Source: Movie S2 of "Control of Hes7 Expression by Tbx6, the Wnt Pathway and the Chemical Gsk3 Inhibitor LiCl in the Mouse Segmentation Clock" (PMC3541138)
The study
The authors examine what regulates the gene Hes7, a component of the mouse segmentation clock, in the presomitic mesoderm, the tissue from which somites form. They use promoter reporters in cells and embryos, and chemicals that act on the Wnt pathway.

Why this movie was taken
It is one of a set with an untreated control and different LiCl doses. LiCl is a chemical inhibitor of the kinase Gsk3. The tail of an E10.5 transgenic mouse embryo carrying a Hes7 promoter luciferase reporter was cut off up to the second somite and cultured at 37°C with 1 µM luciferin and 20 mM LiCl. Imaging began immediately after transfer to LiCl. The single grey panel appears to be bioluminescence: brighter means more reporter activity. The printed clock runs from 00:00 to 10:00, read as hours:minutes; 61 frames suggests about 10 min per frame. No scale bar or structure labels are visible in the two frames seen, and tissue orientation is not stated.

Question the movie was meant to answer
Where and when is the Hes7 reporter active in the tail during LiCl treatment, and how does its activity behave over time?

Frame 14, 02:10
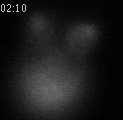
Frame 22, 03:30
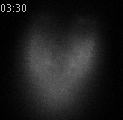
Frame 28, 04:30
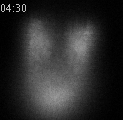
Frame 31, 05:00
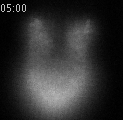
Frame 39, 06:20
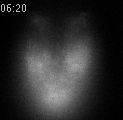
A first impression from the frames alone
Hes7 waves take almost a full cycle to cross the tissue, so two waves coexist. Seen: by the time a wave is partway up or at the front of the columns (near 04:30, 07:20 and 10:00), the tailbud has already started the next one. Earlier notes put the tailbud-to-tip peak delay at about 2.7–2.9 h against a cycle of about 2.7–3 h, and report a shorter delay in the untreated tail at a similar period. Inference: anterior cells may lag further behind the tailbud in 20 mM LiCl even though the tailbud period hardly changes, so Gsk3/Wnt could alter the phase gradient rather than the clock rate. Perturbing the phase relation while sparing the period would be more unusual than simple slowing. Tissue length, tilt and having one explant per condition are serious alternatives.

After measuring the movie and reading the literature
Clock waves overlap in a lithium-treated mouse tail
In the one mouse tail filmed in 20 mM lithium chloride, each wave of Hes7 gene activity takes most of a cycle to run from tail tip to front, so a new wave starts before the old one ends; the paper's figure already marks the two bands, a full-cycle delay is described as normal in cultured mouse tissue, and a tail in a different drug reaches the same delay.

Some things cannot be tested here: there is one tail per condition, no salt control and no shared scale. So the cause of what follows is open.

Somites form from waves of clock-gene activity that start in the tailbud and run forward. The first reader saw a new Hes7 wave lit in the tailbud while the old one still travelled in 20 mM LiCl, and proposed that LiCl changes the phase lag but not the clock rate.

The observation holds in the one tail filmed. On the left, tailbud peaks at 2.00 and 5.00 h reach the tip at 4.83 and 8.17 h, against cycles of 2.7-3.0 h. The lag to 90% of the column is 0.6-0.8 cycle before 4.2 h, 0.8-0.9 until 7 h, and about 1.0 later on the left; on the right it reads 0.1-0.2 then, because tracking fails in a weak zone. The control settles near 0.4, though it also shows two bands briefly.

Evidence on LiCl points both ways. For it, lag per 100 px rises in the LiCl tail to 1.1-1.3 while the control stays at 0.7-0.9 after 4 h, and the two tailbud periods are alike. Against it, the XAV939 tail, in a condition reported with normal period, reaches 0.92-0.95 cycle and 1.33-1.37 per 100 px, with weak tailbud signal. The 40 mM lag is zero or one cycle. The paper's group data show longer periods with dose, significant in cycle 3 at 20 mM, and Wnt targets significantly up only at 40 mM.

The paper already marks both bands in this movie and calls the posterior one abnormal. I infer that it is the next wave's onset, since it spreads forward, but it does so across the weak zone. The nearest opened paper describes one full wave spanning cultured mouse PSM as normal, so a lag of this size is not itself new.

What is left is narrower. After 4 h the LiCl lag gathers in a mid-column step of about 0.3-0.4 cycle, where oscillation amplitude falls to 0.15-0.44 of its neighbours. The control has no dip, nor does the XAV939 tail late on; the 40 mM tail has one briefly. Blurring smooth gradients gave dips no lower than 0.53 and steps up to 0.15, so blur alone is unlikely, although blur over a steeper gradient was not simulated. Several tails per dose, with a selective Gsk3 inhibitor and a NaCl control, would decide.

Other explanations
(1) LiCl raises the lag or steepens the phase gradient: about 30%. For: lag and lag per pixel rise in S2 and fall or stay flat in S1; tailbud periods are alike in this pair; dip in 2 of 2 measured LiCl tails (S2, S3 briefly). Against: n = 1 per dose, XAV939 overlap, 40 mM lag unresolved, right column unresolved after 7 h; group data say period rises with dose (2.5, 2.9, 3.6 h) and 20 mM is significantly longer in cycle 3. (2) Separate posterior domain out of step, as 'abnormal band' may imply: about 10%. For: dip, phase step. Against: the posterior band appears to spread up the columns from 05:00 to 06:50 with later peaks, though it crosses the weak zone where tracking is least sure. (3) Blur or scatter mixing light: about 5% as sole cause. Simulation of a smooth gradient on the S2 outline with blur up to 14 px gave dips no lower than 0.53 and steps no larger than 0.15, against 0.15-0.44 and about 0.3-0.4 in S2; blur also lowers measured lag. It used linear gradients only, so blur over an already steep gradient remains possible. (4) Salt or osmotic effect: untested; would look like (1).

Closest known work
Nearest opened: PMC6769302 (passages): one full wave spans cultured mouse PSM at somite formation, next wave setting out as the last arrives; discusses that changed Wnt could alter wave number. Same: near-cycle lag. Different: theory, no LiCl or Hes7. PMC3541138 (source, opened): marks the two bands, calls one abnormal, no lag. PMC2686089 (passages): 10 mM LiCl left Lfng cycle unaffected in most explants (mouse 9/11), fixed tissue, no lag. PMC4601006 (passages): Wnt inhibition slows the clock, cites this LiCl result. PMC11165719 and PMC5782405 (opened by search term, nothing useful). Aulehla 2008 (PMC7391962) and Sonnen 2018 (PMC5847172) are not in the collection; from memory stabilised beta-catenin gives extra Lfng stripes, a lead only. Left as new: the lag measurement, and the mid-column dip with a phase step.

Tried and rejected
'LiCl changes lag but spares period' not accepted: in this pair tailbud periods are alike and that favours it, but group data show longer periods. 'Tissue length explains it' weakened: per-pixel lag still differs, subject to unknown scale and hand-drawn paths; the thresholded active length was useless (0.80-1.00 of path everywhere). Blur as sole cause of the dip: not reproduced in simulation with linear gradients. S3 lag above one cycle: rejected as unresolvable. S7: up to 51% saturated pixels early, weak tailbud amplitude. S5 late lag used with caution: tailbud amplitude 0.06, up to 1.7% saturated. Global fits gave 2.8 h tail and 3.3-3.4 h mid-column in S2, 3.0 and 3.0-3.2 h in S1, over few cycles, so not relied on.

